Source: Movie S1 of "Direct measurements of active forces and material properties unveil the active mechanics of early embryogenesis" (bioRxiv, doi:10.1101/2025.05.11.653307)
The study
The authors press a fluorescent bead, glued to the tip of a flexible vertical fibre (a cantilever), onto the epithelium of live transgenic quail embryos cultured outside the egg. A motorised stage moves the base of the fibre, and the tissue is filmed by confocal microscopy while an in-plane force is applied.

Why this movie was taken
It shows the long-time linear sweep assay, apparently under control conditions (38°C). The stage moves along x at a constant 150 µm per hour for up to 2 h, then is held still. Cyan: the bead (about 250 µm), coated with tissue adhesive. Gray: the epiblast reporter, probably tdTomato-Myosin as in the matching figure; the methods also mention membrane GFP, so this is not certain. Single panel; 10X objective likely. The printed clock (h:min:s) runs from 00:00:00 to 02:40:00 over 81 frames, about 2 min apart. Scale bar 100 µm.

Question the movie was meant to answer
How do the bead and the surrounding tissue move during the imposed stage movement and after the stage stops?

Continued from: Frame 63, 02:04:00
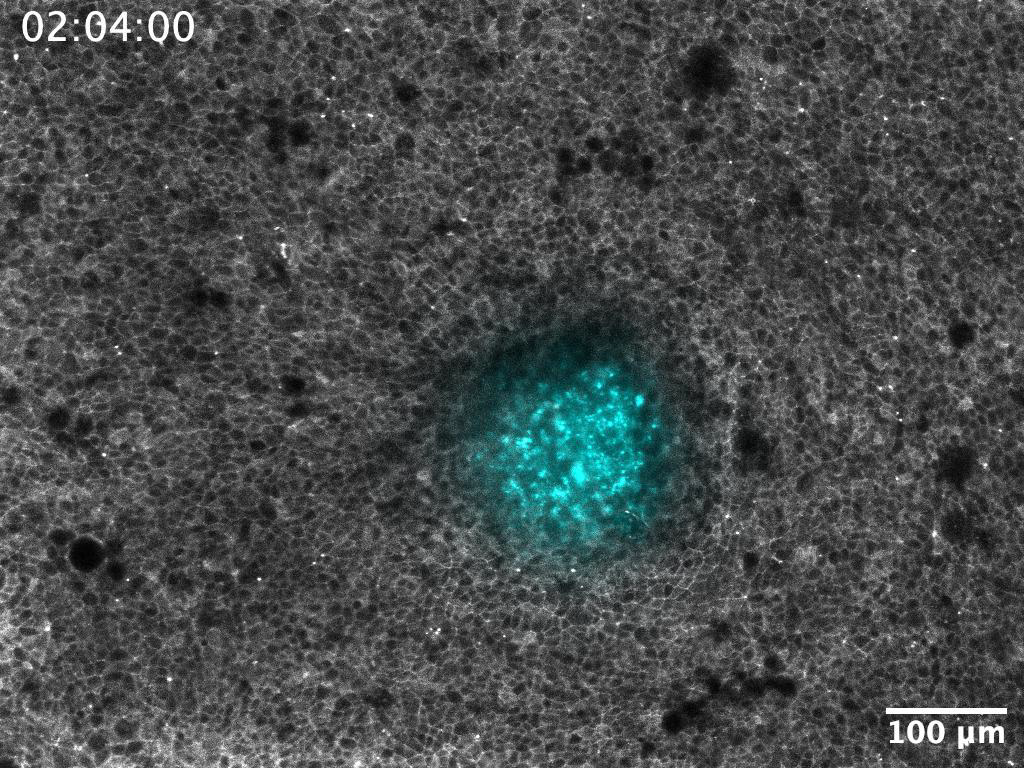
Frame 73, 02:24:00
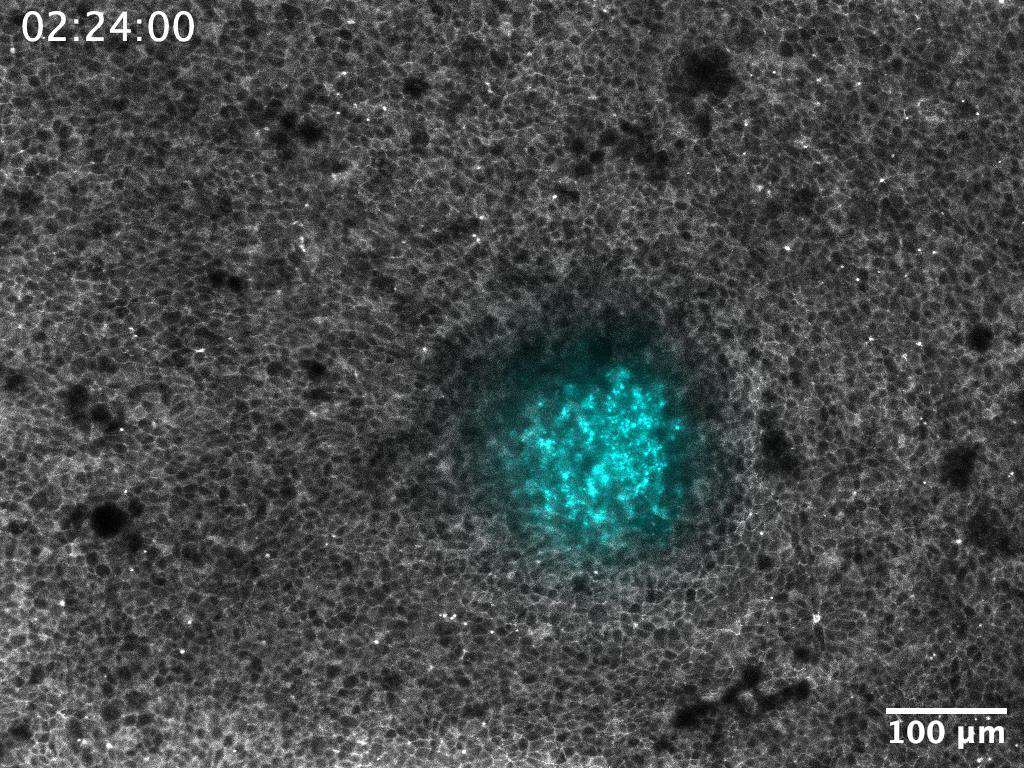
The epiblast keeps moving after the drive should have ended, at less than half the loading speed and with no recoil. The bead advances about 19 µm in 20 min, near 58 µm/h against about 130 µm/h late in loading. The sharp, sustained drop supports a stage stop at 2 h. With the base held, onward movement means that the fibre is unwinding: its nominal bend falls from about 110 to 80 µm as the sheet relaxes stress.

Tissue just ahead moves about 18–20 µm, tissue behind about 16 µm and the flanks about 13 µm, so the bead no longer outruns the cells ahead of it, although shear persists at its sides. Forward motion slows across the field together with the bead, which suggests that much of it is still driven by the fibre. The far rear behaves differently: the sheet moves about 11 µm forward but 16 µm sideways, and sideways motion speeds up rather than slows, pointing to intrinsic embryonic flow. Cells stay attached, with no tear, and the stretched tissue behind has not visibly pulled the bead back, favouring dissipation over mainly elastic storage.

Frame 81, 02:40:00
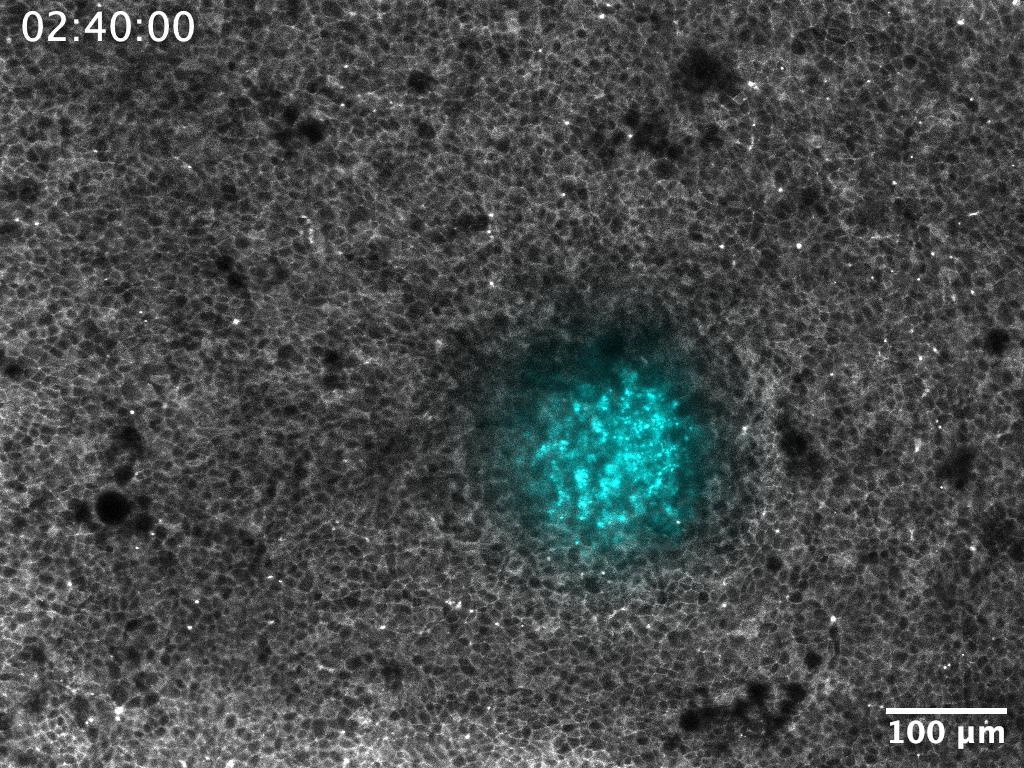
The epiblast is settling: it has carried the bead along without visible recoil. The bead advances about 11 µm in 16 min, slowing from about 47 to 33 µm/h. Tissue just ahead and behind moves 9–11 µm, the sheet about 300 µm ahead about 12 µm and the flanks about 8 µm, so the bead no longer outpaces most of its surroundings. On the nominal stage path the fibre is still bent by about 70 µm, roughly two thirds of its peak, so it probably still pulls and part of this slow motion is creep; intrinsic flow supplies the rest, notably in the far rear, where the sheet drifts about 14 µm sideways. This fits a sheet that dissipates stress by flowing, probably through rearrangement and division: cells remain attached and those ahead compact, although neighbour exchanges were never resolved and absolute force is unknown.

In the far rear, a cluster of dark bodies moves up to about 50 µm sideways toward a large round one, and one of them reaches it, while bright specks and cell outlines drift the other way. These bodies are probably loose or yolk-rich cells sliding over or under the epithelium.

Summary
The epiblast is a living sheet whose junctions and, probably, actomyosin transmit tension between cells while rearrangement and division can dissipate it. From 00:00 to about 00:20 it barely moved along the pull (about 12 µm) as the bending fibre built up load, and it also slipped about 10 µm sideways. It then yielded smoothly, carrying the attached bead about 50 µm by 00:48, 125 µm by 01:28 and 190 µm by 02:00, its speed rising from about 80 to 140 µm/h. Against the nominal stage path, the bead's lag grew from about 40 µm at 00:20 to 70 at 00:48, 95 at 01:28 and 110 at 02:00, so force probably kept rising, but ever more slowly. Within minutes of 02:00 the bead's speed more than halved, then decayed from about 70 to 30 µm/h, with no visible recoil, reaching about 230–245 µm in total by 02:40. Neighbouring tissue moved too, less with distance, but even cells more than 350 µm ahead moved at over half the bead's speed, and no tear opened. Two dark bodies far ahead stayed fixed throughout while the outlines around them advanced; they probably lie outside the sheet, so image drift is unlikely. Cells ahead stayed compact although tissue there shortened by about a quarter; cells behind became stretched along the pull, about 1.3–1.4 times as long as wide.

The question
The movie answers this largely. The motion has three phases: slow start (00:00–00:20), yielding that gradually approaches the imposed 150 µm/h (00:20–02:00), then creep in the same direction at falling speed (02:00–02:40). Surrounding cells move with the bead, which outpaces them during loading but hardly by 02:40. The nominal lag falls from about 110 to 70 µm after the stop, so about a third of the fibre's bend relaxes. This suits a viscoelastic sheet that mainly flows over hours, as avian embryonic tissue is often modelled (PMC12137940). The mechanism is less clear. The stop is inferred from the protocol and the abrupt slowing, fibre bending is not shown, and intrinsic flow continues in the far rear, so creep cannot be cleanly separated from it. Nor does the absence of recoil exclude elasticity, because the fibre was still held and probably still bent: in the same study's force-control movie, a bead whose force is set to zero springs back by about a third of its travel.

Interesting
1. Tissue circulates around the bead. Sheet outlines on both sides behind it move about 35 µm toward its path by 02:00, while those on both flanks ahead move outward. Patches just ahead and behind keep nearly constant area, as in an incompressible fluid sheet. Fairly sure of the pattern, less of its cause, since intrinsic flow contributes. Test: velocity mapping in the sheet, minus an unloaded control.

2. Compression ahead continues as long as the pull does, then stops. The bead-to-dark-body spacing falls from about 170 to 160 µm by 00:48, 150 by 01:28 and 145 by 02:04, then stays constant. Yet cells there hardly elongate across the pull, so neighbour exchange probably absorbs the strain. Bright bars that flare and close to a dot within about 10 min look like division rings, and division may help cells exchange neighbours (PMC7511600). Moderately sure. Test: track membrane-labelled cells, and block division or myosin activity.

3. Dark bodies in the far rear gather around a large round one (02:24–02:40), while nearby epithelial outlines move the other way. They may be loose, yolk-rich cells that adhere to one another. Fairly sure they move independently, unsure of identity. Test: depth stacks with nuclear, yolk-lipid and death markers.

